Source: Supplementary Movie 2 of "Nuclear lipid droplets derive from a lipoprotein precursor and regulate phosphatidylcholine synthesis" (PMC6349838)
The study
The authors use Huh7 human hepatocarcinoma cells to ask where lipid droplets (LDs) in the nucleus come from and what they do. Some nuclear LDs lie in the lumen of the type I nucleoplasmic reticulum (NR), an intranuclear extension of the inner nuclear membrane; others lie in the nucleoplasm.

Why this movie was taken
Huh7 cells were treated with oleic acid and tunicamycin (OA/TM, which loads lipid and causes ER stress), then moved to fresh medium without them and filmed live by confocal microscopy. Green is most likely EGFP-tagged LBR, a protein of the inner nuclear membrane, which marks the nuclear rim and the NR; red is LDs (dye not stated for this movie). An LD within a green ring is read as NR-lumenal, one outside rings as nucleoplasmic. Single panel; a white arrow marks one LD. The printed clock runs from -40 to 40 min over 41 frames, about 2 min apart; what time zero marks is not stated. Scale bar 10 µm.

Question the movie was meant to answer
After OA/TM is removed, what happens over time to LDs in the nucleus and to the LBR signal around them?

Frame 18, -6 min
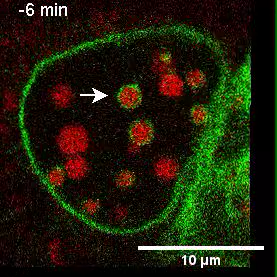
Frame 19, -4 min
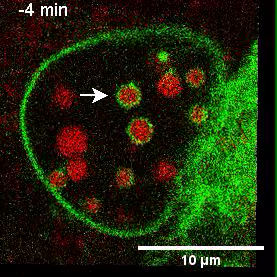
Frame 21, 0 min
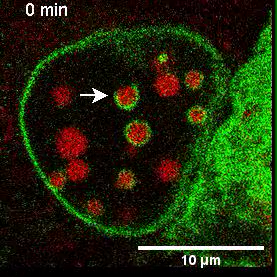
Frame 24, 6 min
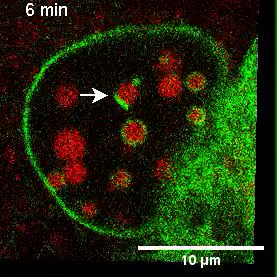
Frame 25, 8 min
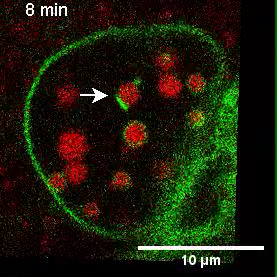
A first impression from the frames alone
Sheath opening is one-sided but slow: a gap first, then staged withdrawal over about 4-6 min. Frames: the ring is closed at -2 min. It has a gap on one side at 0 min, with a crescent opposite. It is a thick patch plus a knob at 2 min and a straight bar by 4-6 min. The droplet neither jumps nor shrinks. Established: pores in a free, tense bilayer usually open or reseal much faster than minutes. Inference: the membrane is probably peeling off against drag, for example adhesion to the droplet, lamina or chromatin, or proteins stabilising the free edge, rather than popping under tension. Clustering of LBR within an intact sheath would also look slow, so the speed itself is a clue to mechanism.

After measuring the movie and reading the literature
Membrane around nuclear fat droplet withdraws over minutes
In two of two films where it could be measured, the membrane around a fat droplet in a liver-cell nucleus opened on one side and then drew back over minutes, but why it takes minutes was not tested.

What could not be tested comes first: there is no imaging faster than 2 min, no second membrane marker and no perturbation, so the cause of the slow withdrawal is open.

The arrowed droplet sits in an LBR-positive sheath that is complete for 38 minutes. On an unwrapped angle-time map its coverage falls from 360 deg at -2 min to 275, 210 and 150 deg at 0, 2 and 4 min, then drifts to about 90 deg by 16 min. Three thresholds agree on this course and the neighbouring ring stays largely closed. The first reader's observation stands, with two changes: the opening is one-sided only at 0 min, and the knob sits where the ring was already LBR-bright (maximum there in 10 of 20 earlier frames).

Checking my first report changed it. I had described a fast phase and a slow tail. That came partly from leaving the knob out of the count at 2 min. With total coverage the steps are similar, and a single exponential with a time constant near 5 min is preferred in this event. The two-phase claim is dropped.

Movie 1 shows the same order, about three times slower and noisier: 255 deg at 0 min, 165 at 14 min, 50 at 24 min, then 85-135. So in 2 of 2 measurable events complete withdrawal took minutes. That supports the reader against a sheath that pops off in seconds. It does not show that the edge moves steadily, because each 2-min step could be quick.

The proposed cause is less secure. The paper shows the ring lacks lamins A/C and B1, so lamina drag on it is unlikely. In the single Movie 3 event perilipin-3 covers 24 of 24 sectors in the first frame it is seen. A large, sealed remnant should block that, although diffusion beneath a loose one could allow it. Barrier loss may therefore be faster than membrane withdrawal, but LBR could not be measured in that movie.

In Movie 2 only, the remaining patch doubles in LBR density and, from about 10 min, a thread to the neighbour's sheath reads 35-39 against 8-9 at control angles. I infer that the sheath draws back onto its connections with other reticulum. In Movie 1 a neighbouring LBR-positive droplet blurs the same test.

The paper reports ring disintegration, its Fig. 3c stills show the staged loss, and Supplementary Figs 3 and 4 add EM defects and washout with inhibitor. I found no rates there or in the papers read. What is left as new is small: a timing measurement in two events and remnant geometry in one.

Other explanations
1) Slow peeling against drag (first reader), about 45%, overlapping the best reading. FOR: graded loss in 2 of 2; crescent hugs the droplet in Movie 1. AGAINST: the paper finds lamin A/C and B1 lacking from the LBR ring, so lamina drag on the ring is unlikely; and perilipin-3 coats 24 of 24 sectors within one 2-min frame in the one Movie 3 event, which a large sealed remnant should block. Diffusion under a loose remnant, or along the droplet surface, could reconcile these. Drag from droplet or chromatin, and edge-stabilising proteins, are untested.
2) LBR clustering in an intact sheath, about 12% in Movie 2. FOR: LBR is the only marker and doubles. AGAINST: the bar leaves the droplet curve; EM defects and perilipin-3 entry come from other cells.
3) Focus or rotation, under 5%: control ring and droplet radius steady, remnants last 40 min.
4) A hole begun out of plane: not excluded; would lengthen the true time.

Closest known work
Nearest: PMC6349838 (opened, source), the same event with Fig. 3c staged stills. Left as new: only the coverage-time measurement in two events, the threefold difference between them, and the remnants and thread of Movie 2. PMC8846306 (opened, passages): review of the NR-rupture route, PML-II and loss of lamina, SUN1 and LBR; no timing found. PMC12879034 (opened, passages): PML-II patches on stressed, lamin A/C-deficient inner membrane; no sheath opening found. PMC5102442 (opened, passages): spreading and rupture of supported double bilayers over tens to hundreds of seconds with threads at pinned points; synthetic. PMC8188222 and PMC9617480: search abstracts only (long-lived vesicle pores; lamin C at whole-envelope ruptures).

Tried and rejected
Two-phase kinetics: rejected on total coverage in both movies (AICc 120.0 against 123.0 in Movie 2; 141.7 against 148.3 in Movie 1); my earlier patch-only fit mixed in a reclassified remnant. Total green near the droplet as LBR conservation: scattered, partly masked by the arrow, falls from about 30-44 k to 16-27 k; cannot tell loss from movement out of plane. Droplet shift as release: references move too. Movie 3 LBR ring-fit (54, 40, 28 in frames 21-23): contaminated by the rim. Other small ringed droplets in Movie 2 were not scored.

